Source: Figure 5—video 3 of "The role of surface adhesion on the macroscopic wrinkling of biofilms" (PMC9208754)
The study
The authors grow biofilms of wild-type Pseudomonas aeruginosa PAO1 on PDMS in straight microfluidic channels (500 µm wide, 100 µm high) under a constant flow of dilute tryptone broth at 25 °C, and examine how the biofilm's three-dimensional structure develops.

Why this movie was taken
It belongs to a set in which close-ups of the biofilm, in the channels of its folded structure, are filmed at different speeds of the surrounding nutrient flow and analysed by differential dynamic microscopy, which estimates movement speed from image differences. Here the surrounding flow is 11.1 mm/s (printed label: 11 mm/s); a companion movie has no flow. It is a single greyscale view with no fluorescent marker, apparently brightfield, the mode stated for this analysis. Images for the analysis were acquired at 2000 frames per second, but the time between frames in this file is not stated and no clock is printed. Scale bar 5 µm. The field is small and grainy; the paper does not identify individual features in it.

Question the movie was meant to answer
What movement, if any, is seen within this part of the biofilm while medium flows around it at this speed, and does it have a preferred direction?

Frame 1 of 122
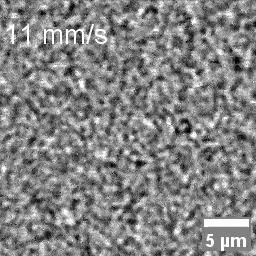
Pseudomonas aeruginosa builds this biofilm by dividing on the PDMS wall and binding its daughter cells together with secreted matrix, chiefly polysaccharides, with protein and extracellular DNA. Growth in a film held by its surface and neighbours builds up compression, and such a film can buckle away from the wall; the study's folded structure contains channels, and this view lies in one of them. A fold's interior may hold fluid and loose cells, shielded from the stream by the surrounding biofilm. PAO1 cells are rods roughly half a micrometre wide and one to three long, each able to swim with a single polar flagellum.

The experiment asks whether outside flow at 11 mm/s drives transport in here. Directed drift would suggest that medium penetrates the fold; undirected motion would point to Brownian jostling or swimming.

For now, the roughly 28 µm field is filled with micrometre-scale and finer mottling, with no clear fold wall or alignment. The grain is about the size of a cell's width, so it probably comes from crowded cells and matrix refracting light at several depths, with camera noise added. One dark, ring-like feature over a micrometre across could be a cell out of focus or seen end-on. A single frame cannot show whether anything moves.

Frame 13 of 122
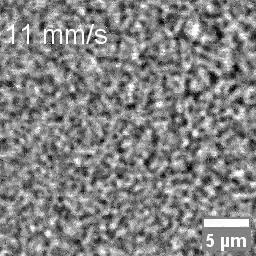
The material in this part of the fold appears to be mobile rather than locked in matrix, because cells held by polysaccharide should keep the same neighbours and give a mottling that persists. Here the ring-like feature has gone by frame 3, and a dark, rod-sized streak of about 2–3 µm shows only at frame 7. The loss is graded, however: each step keeps about a quarter of the fine, cell-sized pattern but just over half of the broader patchiness several micrometres wide, and four steps later about 5% and a fifth remain. Loose cells or debris shifting by less than a micrometre would do this, since small shifts erase fine detail first; camera noise would be renewed completely in each frame. This weakens my earlier suggestion that matrix-bound cells make most of the grain, although subtraction of a static background could have removed those.

The pattern that survives a step stays in place to within about 0.1 µm, so no direction emerges. How fast this is depends on the unstated frame spacing: at 2000 per second a swimming cell would shift only about 0.01 µm, whereas at longer spacing swimming or diffusion could suffice.

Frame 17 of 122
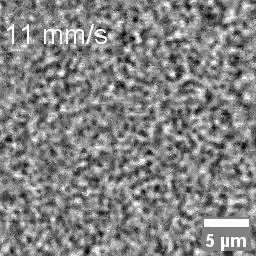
The suspended material in this part of the fold keeps rearranging at the same pace: each frame still holds about a quarter of its predecessor's cell-sized pattern and half of the broader patchiness, too little for the eye to follow single objects but far more than chance. A dark streak about 2 µm long, the size of a PAO1 rod, stands out at frame 14 but has no clear counterpart at 15, and the curved feature at frame 17 has no precursor at 16. Either could be a cell, debris, or chance overlap of out-of-focus objects.

To scramble contrast about 2 µm across in one step, objects need move only about 0.3 µm sideways, or leave focus. At the 2000 per second acquisition rate that would mean about 0.6 mm/s, far beyond swimming. PAO1 swimming at about 24 µm/s in bulk medium (PMC7820011) would need roughly 13 milliseconds between frames, and Brownian jostling longer still. The spacing therefore decides between flow and swimming, and it is unknown. The surviving pattern shows no shared shift, so no direction is evident.

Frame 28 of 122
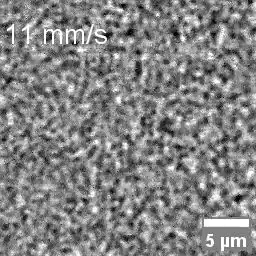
The contents of this part of the fold keep rearranging without settling or organising, so no new phase has begun. A pair of dark patches at frame 24, each about a micrometre across, is gone by frame 26, and a dark streak about 1.7 µm long at frame 28, plausible for a PAO1 rod, has no recognisable precursor.

Rods carried in shear often spend more time aligned with the flow, and fast carriage during a long exposure would smear them along one axis. The mottling shows no lasting common elongation, and a smear of even half a micrometre would make one plain, so neither effect is evident; a short exposure, weak local shear or end-on cells could still hide a current.

Fixed cells whose image had been subtracted, leaving camera noise, would not look like this: noise shares nothing between frames, whereas broad patches here keep over half of their pattern for one step and more than a third for two. Loose material moving within the fold is the better reading. No shared shift above about 0.1 µm per step appears, but that alone does not separate slow stirring, swimming and diffusion.

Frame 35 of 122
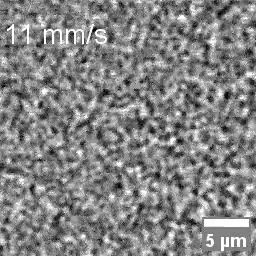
The contents of this part of the fold show no change of regime: most cell-sized contrast is lost at each step while broader patches fade over several, with no settling, clearing or lasting alignment. A dense dark patch about a micrometre across at frame 30 has no clear counterpart in the frames either side, and a faint ring roughly 4 µm wide at frame 33 cannot be found at 34. The ring is wider than a PAO1 cell's body, so if it is real it may be the diffraction halo of a cell or particle out of focus. Such an object would lose its halo by moving sideways or in depth.

The graded fading supports real suspended material, although any single shape may still be a chance overlap. At frame 35 two dark streaks about 2 µm long, plausible as rods, lie at different angles, and the field as a whole is almost perfectly isotropic, so they give no sign of flow alignment. The pattern that survives each step stays in place, which argues against a slow shared drift; swimming, diffusion and undirected stirring remain unseparated.

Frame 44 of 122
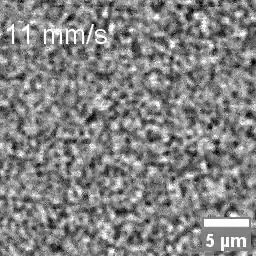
The contents of this part of the fold keep losing most cell-sized pattern at each step and broader patches over several, with no settling, clearing or trackable drift. At frame 38 a bright bar about 2.5 µm long lies beside a hooked feature of similar size, and both are unrecognisable by frame 39. The bar is long enough to be a PAO1 rod, but the hook is not a normal shape for this straight cell, so overlapping cells, matrix debris or chance contrast is likelier.

Several short streaks at frames 38 and 39 share the bar's orientation, and across the field the grain leans the same way in both frames, but only slightly. Cells carried quickly by fluid, or rods aligned by shear, could produce it. A steady current should keep that axis, yet it is lost by frame 40, and the lean is far weaker than a smear of half a micrometre would give, so brief chance alignment explains it as well. Even a real axis would not reveal which way material moved, and the surviving pattern shows no shared shift.

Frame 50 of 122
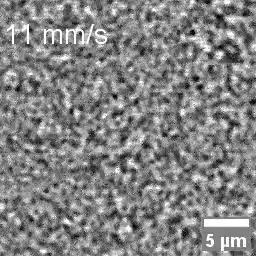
The contents of this part of the fold keep rearranging at an unchanged pace, with no settling, clearing or shared drift. A compact bright spot just under a micrometre across at frame 45, small enough to be a cell end-on or a particle, cannot be identified with confidence at 46.

Two features may last longer. A dark streak about 1.5 µm long at frame 47 has a similar neighbour at 48, and a bright patch at 48 has a possible match at 49, displaced by about half a micrometre. Neither is recognisable by frame 50. Such short survival needs no special class of attached cell: about a quarter of the cell-sized pattern outlives one step everywhere, so some objects should stay recognisable for a frame or two before they move off or leave focus. In mottling this dense, chance matches are also expected, and the two cannot be told apart for a single spot.

Two short matches set no direction. Over the whole field the surviving pattern shifts by no more than about 0.1 µm per step, so swimming, diffusion and undirected stirring all remain open.

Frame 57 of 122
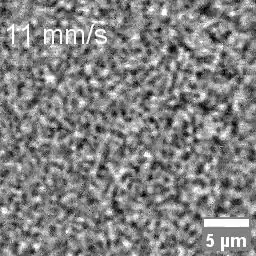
The material in this part of the fold still loses most of its cell-sized pattern at each step and its broader patches over several, with no settling or trackable drift. The contrast is a little stronger along one side of the field, by about 7% on average, and stays so in every frame here, including 53 where the difference looks smallest; the grain itself is scarcely coarser. That side may hold more suspended cells or debris, or lie nearer focus; uneven illumination is a simpler alternative.

Short parallel bands, roughly 0.7 µm apart, appear in small patches at frames 55 and 57. Side-by-side PAO1 rods could make them, as could the diffraction fringes of one out-of-focus rod. They tilt differently in the two frames and are absent at 56, so they do not revive the common axis hinted at around frame 38. Rods held in matrix should have kept their place and angle. What moves the contents remains open, though the surviving pattern shows no shared drift.

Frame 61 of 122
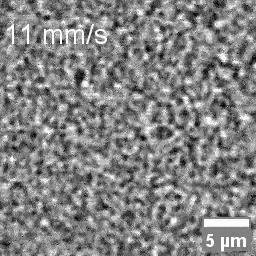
The contents of this part of the fold keep rearranging, and two of the clearest cell-sized objects so far stand out at frame 61. One is a dark oval about 2.5 µm long with a bright rim, the length of a PAO1 rod but too wide for one in focus, so it may be a defocused cell, a dividing pair or debris. The other is a compact dark spot, under 2 µm long, with a bright spot at one end. Neither springs from nothing: a smaller dark patch already lies at the compact spot's place at frame 60, and a less defined dark area lies where the oval forms. If real, these objects probably sharpened by coming nearer to focus or turning, rather than being carried in from far away; chance overlap remains possible.

Neither is visibly drawn out into a streak, as fast carriage during a long exposure would do. The contrast stays slightly stronger on the same side through frames 57–61, which favours a fixed difference in focus, lighting or cell density over a passing clump of cells. No direction emerges.

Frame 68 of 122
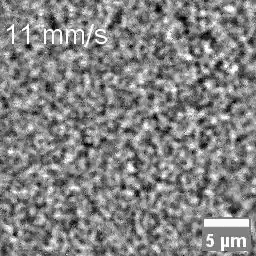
The contents of this part of the fold continue to lose most cell-sized pattern at each step. The compact dark spot of frame 61 is gone at 62, and the rimmed oval leaves at most a faint remnant in place, as expected if they moved on or left focus, though also if they were chance overlaps.

One feature may last longer: a bright spot about a micrometre across at frame 66 has possible counterparts at 67 and 68, displaced by roughly 0.8 µm and then by about 1 µm back. If this is one object it wanders rather than drifts, as a loose cell swimming or jostled in still fluid might, but its shape changes and chance matches are likely in this grain.

Short parallel streaks about 2 µm long at frame 66 could be aligned rods or material smeared by flow, and the field as a whole leans slightly the same way, but the grain is rounded again by 68. A steady current should have kept that axis. The surviving pattern shows no shared shift above about 0.1 µm per step, so no direction is evident.

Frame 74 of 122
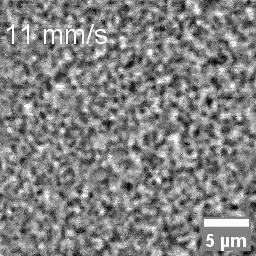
The contents of this part of the fold keep losing most cell-sized pattern at each step and broader patches over several, with no settling or shared drift. The bright spot that might have wandered through frames 66–68 has a possible counterpart at 69, within about half a micrometre, but bright grains are so common that this match is hardly better than chance; it neither confirms nor excludes a loosely held cell.

A thin, curved dark line roughly 6 µm long appears at frame 69 and is gone by 70. It is too long for one ordinary PAO1 rod. A matrix strand or a few cells end to end could make it, as could part of a defocused object's diffraction ring, but a strand anchored to the fold wall should have persisted. Chance joining of dark grains is at least as likely.

Several rounded dark patches over a micrometre wide at frame 71, plausibly defocused cells or debris, are also lost by 72. The contrast remains slightly stronger on its usual side in every frame, still consistent with uneven focus or lighting. Direction remains unresolved.

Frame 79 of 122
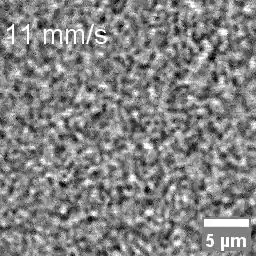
The contents of this part of the fold keep rearranging at the same pace, with no settling, clearing or shared drift, so the state seen since the start continues.

Ring-like outlines about 2.5–3 µm wide appear at frames 78 and 79, roughly 3 µm apart and neither with a convincing precursor. Either could be the diffraction halo of a defocused PAO1 cell or particle. Reading both as one object would need a step of several cell widths, about 6 mm/s at 2000 frames per second, yet the pattern that does survive from frame to frame here stays within about 0.15 µm of its place. A current fast enough to make such steps should have carried neighbouring grains with it. The outlines also differ in shape, and arcs form easily by chance in this grain, so two unrelated outlines are the better reading. Curved bands at frame 76 vanish as quickly.

Transport by a shared flow therefore gains no support from these frames.

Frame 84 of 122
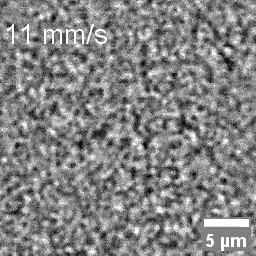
The contents of this part of the fold keep rearranging, with no settling, clearing or traceable drift. The outline at frame 79 has no convincing successor at 80. A carried object stepping about 3 µm should usually have stayed within this 28 µm field, so the 6 mm/s reading loses its remaining support.

At frame 81 grains in one patch of the field are drawn out along roughly one axis, as rods in shear or material smeared by flow might be, but the rest of the field is as rounded as ever and the patch is rounded again at 82. A steady current should hold that axis and affect its surroundings, so a brief local alignment of cells or chance explains it better.

A dark patch about 2.5 µm wide with a partial bright rim at frame 83 has a less regular dark patch in the same place at 82, so if it is an object it probably changed focus or shape there. A curved dark line about 4 µm long at 84 lacks a precursor. Both could be defocused cells or debris, or chance overlap, and no direction emerges.

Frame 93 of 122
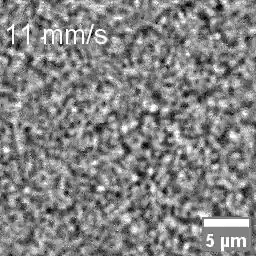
The contents of this part of the fold show no change of state: cell-sized contrast is still replaced between frames, without settling, clearing or traceable drift. The curved dark line at frame 84 is unrecognisable at 85, where several compact dark spots about a micrometre across appear. These could be defocused PAO1 cells or debris, but none can be followed to 87, and the streaks at 90 and 91 lie at mixed angles, giving no sign of rods held in alignment by shear.

Single spots are a poor test here. Differential dynamic microscopy instead pools all the image differences: diffusing cells should lose their pattern over a time that rises with the square of the length scale, carried cells in proportion to it, and a current should make the loss depend on direction. Visual inspection cannot make that distinction at this sampling, so transport by flow remains possible but undemonstrated.

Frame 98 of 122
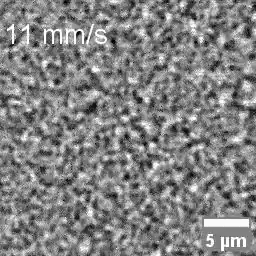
The contents of this part of the fold keep rearranging without settling or traceable drift, but some of the transient shapes now hint at material lying at several depths. A bright arch about 4 µm across around a dark core at frame 94 is gone by 95. At frame 97 several curved bands, some several micrometres long and roughly parallel, sweep across one side and are lost by 98. Both are larger than a PAO1 cell; they could be diffraction rings of cells or debris well out of focus, though chance joining of grains can also make arcs.

A ring is drawn by fine lines, so it is fragile: shifts of a few tenths of a micrometre among several overlapping objects, or a change of depth, could break it up in one step. Its loss therefore does not call for movement across the field. The broader patchiness, by contrast, keeps about half its pattern over the same step. The bands curve and cross other streaks, so they do not define a flow axis, and the surviving pattern shows no shared shift.

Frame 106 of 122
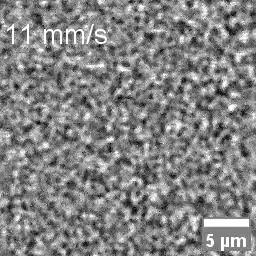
The contents of this part of the fold continue in the same state: most cell-sized contrast is lost at each step, broader patches keep over half their pattern, and there is no settling, clearing or traceable drift. A bright patch about 2.5 µm wide with a partial dark rim at frame 103 could be a defocused PAO1 cell or debris, but it has no clear counterpart at 102 or 105.

At frame 106 two bright bars, about 2 and 1.5 µm long, lie almost end to end. Two rods aligned by shear could look like this, as could one object smeared along a current, but neither bar has a precursor at 105 and the surrounding grain does not share their axis. The bright bars at frame 101 lie at mixed angles, so chance alignment is at least as likely.

The lack of any gradual change argues against a clump passing through or loose cells being steadily washed out. The surviving pattern stays within about 0.1 µm of its place at each step, so a slow shared current is not evident either.

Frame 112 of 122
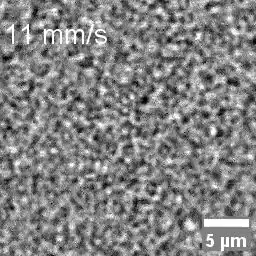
The contents of this part of the fold keep rearranging, but one dark spot lasts longer than most. It lies at the edge of the view and keeps its place from frame 110 to 112, changing in size and shape, as a cell or debris held at the fold's surface might. The pattern near that edge is generally somewhat longer-lived than in the adjoining interior, so slower material there is possible, though an optical difference near the edge could also contribute.

Another dark spot, about a micrometre across at 111, has a similar spot nearly 3 µm away at 112. One object making that step would imply about 6 mm/s at 2000 frames per second, too fast for swimming. No neighbouring grains share the shift, and across the field the surviving pattern stays within about 0.1 µm of its place, so this is best read as a chance match.

The end-to-end bars of frame 106 are gone by 107, where bright streaks lie nearly at right angles to one another. That weakens the case for shear alignment, and no direction emerges.

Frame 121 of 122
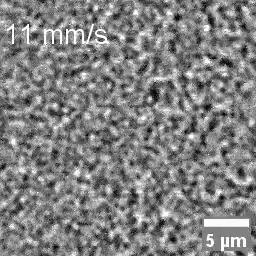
The contents of this part of the fold keep rearranging as the movie nears its end, with no settling, clearing or shared drift. The dark spot at the edge of the view remains largely recognisable in place until about frame 117 and is lost by 118. Such survival is longer than usual in this mottling, so a cell or debris moving more slowly near the fold's surface remains plausible there. The apparent 3 µm jump between 111 and 112 was not followed by any shared movement.

At 121 a dark core just under a micrometre across sits in a bright arc nearly 3 µm wide, plausibly one defocused PAO1 cell or particle. A bright hook of similar width caps another dark patch. Neither has a precursor at 119, and an oval outline at 118 is also lost by 119.

The graded loss, fine pattern first and broad patches later, fits loose cells and debris shifting in fluid and not camera noise. The surviving pattern shows no preferred direction, which favours undirected motion, either swimming or jostling, over a steady current, though material moving too fast to leave any pattern would escape notice.

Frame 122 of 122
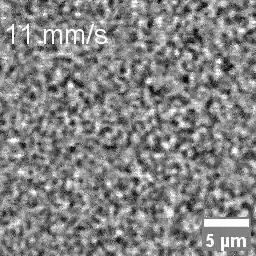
The contents of this part of the fold end the movie as they began: the last step keeps about a quarter of the cell-sized pattern and over half of the broader patchiness, with no settling, clearing or shared drift. The dark core in its bright arc at frame 121 has no counterpart at 122, so reading it as one defocused PAO1 cell gains no support. Near the dark patch under the bright hook lies a bent dark streak, about half a micrometre away and at a different angle, with the hook broken up. A loosely attached cell or debris pivoting in place could look like this, but the local pattern matches no better than chance, so it is weak evidence for a survivor.

Through the whole movie the material loses its fine pattern quickly and its broad patches slowly, always without a preferred direction. Loose cells and debris moving incoherently fit this best, by swimming, by Brownian jostling or both; a shared current through this part of the fold is not seen, unless it moves material too fast, or too much in depth, to leave a matching pattern.

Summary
*Pseudomonas aeruginosa* builds this biofilm by dividing on PDMS and binding its daughter cells in secreted matrix. Growth confined by adhesion and neighbouring cells builds compression, which can buckle the film into hollow folds; no wall or buckling is visible here. A fold's channel could hold fluid and loose cells, carried by flow, swimming or Brownian motion, whereas matrix-bound cells should keep their neighbours. In other PAO1 biofilms, swimming cells occupy cavities free of the polysaccharide Psl (PMC2654510).

From frame 2 to 122 the contents stayed in one state, without settling, clearing, clumping or lasting alignment (frame 2 nearly repeats frame 1). Each step kept about a quarter of the cell-sized pattern and over half of the patchiness several micrometres wide; almost nothing remained after ten to twenty. Small movements of loose material erase fine detail first, as here; camera noise would share nothing between frames. Rod-sized streaks (frames 14, 28, 35), a rimmed oval (61) and arcs (94, 97) came and went, most of them indistinguishable from chance overlaps. Frame spacing is unstated, so durations and speeds cannot be given.

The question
The movie shows movement inside the biofilm but no preferred direction. The surviving pattern kept its place to within about 0.1 µm per step, and a current carrying even a tenth of the pattern steadily by about 0.1–5.6 µm per step should have been noticeable. Hints of a common axis at frames 38–39, 66 and, in one patch, 81 faded within a frame or two, and apparent 3 µm steps (78–79, 111–112) were not shared by surrounding grain. The companion no-flow movie shows the same graded, undirected turnover, somewhat faster per frame for broader patterns. If both use the same frame spacing, outside flow is not needed to drive it. Swimming is therefore plausible, but the decay does not cleanly separate it from diffusion. Flow too fast, or too much in depth, to leave a matching pattern is not excluded.

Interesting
In the wider companion view, movement fills a connected network of passages around islands whose texture stays almost unchanged. I am confident of this contrast: loose material occupies passages between fixed biofilm. Labelled cells would show whether the movers are living rods, and mutants lacking flagella whether they swim.

Turnover is not uniform across this field. Pattern lasts longest along one side, where contrast is slightly weaker, and a dark spot at the opposite edge held its place from about frame 110 to 117. Cells slowed near a fold surface could do this, but the no-flow movie has a similar gradient, so fixed geometry or optics may be responsible; confidence is low. Refocusing and rotating the sample would test it.

Rings and arcs wider than a cell body appear at frames 33, 94 and 97. They could be defocused cells or debris, suggesting material at several depths; chance joining of grains is a serious alternative, so confidence is low. Fast focal stacks of fluorescent cells, with a cell-free noise control, would test this.

